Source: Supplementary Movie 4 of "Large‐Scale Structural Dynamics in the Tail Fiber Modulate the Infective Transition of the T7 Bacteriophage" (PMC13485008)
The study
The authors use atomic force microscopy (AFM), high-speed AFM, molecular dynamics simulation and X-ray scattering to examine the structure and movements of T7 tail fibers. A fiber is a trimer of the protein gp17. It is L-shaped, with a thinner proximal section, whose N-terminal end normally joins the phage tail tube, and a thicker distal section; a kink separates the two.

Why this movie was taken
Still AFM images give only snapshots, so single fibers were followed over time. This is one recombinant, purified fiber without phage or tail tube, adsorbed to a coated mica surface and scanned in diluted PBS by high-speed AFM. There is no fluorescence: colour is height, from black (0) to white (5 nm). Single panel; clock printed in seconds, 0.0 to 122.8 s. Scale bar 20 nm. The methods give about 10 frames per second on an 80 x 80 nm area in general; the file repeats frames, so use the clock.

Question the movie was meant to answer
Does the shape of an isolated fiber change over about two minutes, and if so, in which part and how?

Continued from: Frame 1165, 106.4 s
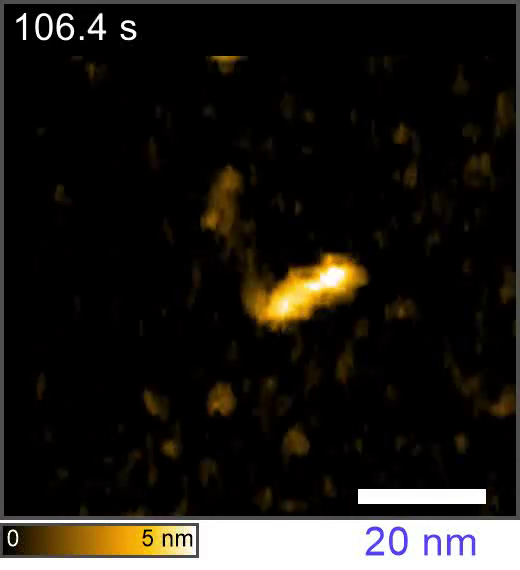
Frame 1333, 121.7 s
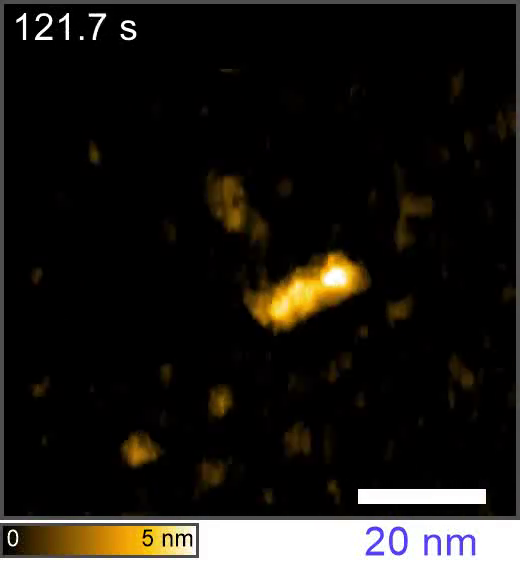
The fiber's proximal section stays uncoiled and only partly traceable, but its low middle stretch appears to settle on a new path. The low strand fades by 108.9 s and a short stub stands alone on the kink at 111.6 s. A thin thread spans the gap at 114.1 s. From 116.5 s, the N-terminal clump is drawn out toward the kink as a tail, reduced to a bead at 119.3 s and a tail again at 121.7 s, each time in the same place. This lies 3–4 nm closer to the distal section than the earlier thread, while the distal trimer has not moved, so drift does not explain it. The loosened gp17 chains have probably bowed and found a new surface contact, although an adsorbed particle could supply the bead, since others come and go nearby.

The distal trimer keeps its length and direction, its height peaks merely flickering. So far, the lasting shape change lies in the proximal section, which has not regained its former height. Hinging at the kink itself remains unproven, because no firm shaft is left from which to read an angle.

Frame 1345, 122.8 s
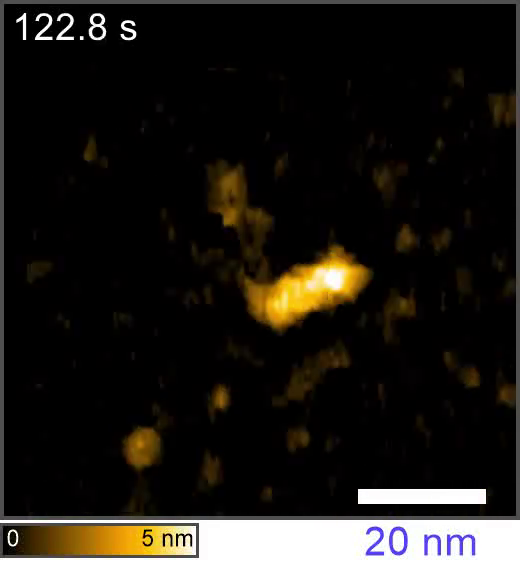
The fiber's proximal section keeps its new bowed path to the end of the movie and becomes traceable from clump to kink, though only as a low strand. The drawn-out tail breaks into a bead with a faint thread beneath it at 122.0 s and rejoins the N-terminal clump as one elongated body at 122.6 s. By 122.8 s a low, patchy strand spans the gap of roughly 7 nm to the kink. The surface baseline also rises then, exposing a faint patch beside the distal section, but the thread was visible earlier on a dark background. This favors loosened gp17 chains over a separate adsorbed particle and argues against breakage.

The distal trimer keeps its length and direction; the pointed C-terminal tip is within earlier flicker. Over two minutes, then, this isolated fiber changed shape in its proximal section: a straight shaft about 2 nm high first bent, then collapsed abruptly and never rebuilt. The simplest reading is that the helical coiled coil came apart while the folded distal domains held. Bending before the collapse may reflect compliance useful to a phage searching for receptors, but the uncoiling may owe much to the mica and the tip, and hinging at the kink remains unproven.

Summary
The T7 tail fiber is a gp17 trimer. Its folded distal section stayed stiff, while its thinner proximal section bent and then collapsed, probably by uncoiling. From 0 to about 53 s the fiber remained an L, with a mostly straight proximal shaft about 2 nm high and a kink near a right angle. Lobes at its free N-terminal end forked, hooked and spread between scans, probably folded N-terminal domains on flexible links. At 54.1 s the shaft folded about 9 nm from the kink and stayed bent at nearly full height through 60.1 s. At 60.4 s its middle dropped to about 0.5 nm and did not recover. From about 76.5 s the stub beside the kink lost height too. Afterwards only thin threads or low strands were seen, on a path 3–4 nm closer to the distal section from 116.5 s. The distal section kept its length, direction and height. The study's structure model makes the proximal section a three-helix coiled coil, so loss of that coil explains the drop best. No phage or host was present here.

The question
The movie answers the question clearly for this one fiber: the shape changes, lastingly, in the proximal section. It is straight at 0.0 and 34.6 s, slightly curved at 53.2 s, bent from 54.1 to 60.1 s, and low and mostly untraceable from 60.4 s. Comparing scans with equally dark surfaces gives the same loss of height, so baseline jumps do not explain it. The authors caption this movie as uncoiling or unfolding of the proximal region, which fits. Height alone does not show secondary structure, and breakage is unlikely but not excluded, since threads still join the two ends. Hinging at the kink is not established: the strand at 40.9 s lasted one observed scan and was much lower than the shaft. Once the shaft is gone its angle cannot be read. Mica contacts and tip forces limit how much of the change can be called intrinsic.

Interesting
First, the shaft failed in steps: a bend at 54.1 s, collapse of the middle at 60.4 s, and spread into the stub from about 76.5 s. A local weak spot in the coiled coil may buckle first and then let the helices part. I am confident of the steps, less so of the cause, since baseline shifts near the first two may mark changes in tip force. Scanning many fibers at different forces, and cross-linking the helices there, would test this.

Second, the side lobe near the N-terminal end, bridged by beads at 34.6 s and still present at 53.8 s, was gone by 54.1 s, just as the shaft folded. If it is an N-terminal domain, its release may have freed the shaft, but one coincidence is weak evidence and the lobe may be separate protein. N-terminal truncation or labelling, on several coatings, would help.

Third, two high regions, beside the kink and at the C-terminal tip, recurred in the distal section, which did not lose height while the shaft did. They probably mark separate folded domains; I am fairly confident, although baseline shifts hide them. Comparing simulated AFM images of a gp17 model with domain deletions would test this.

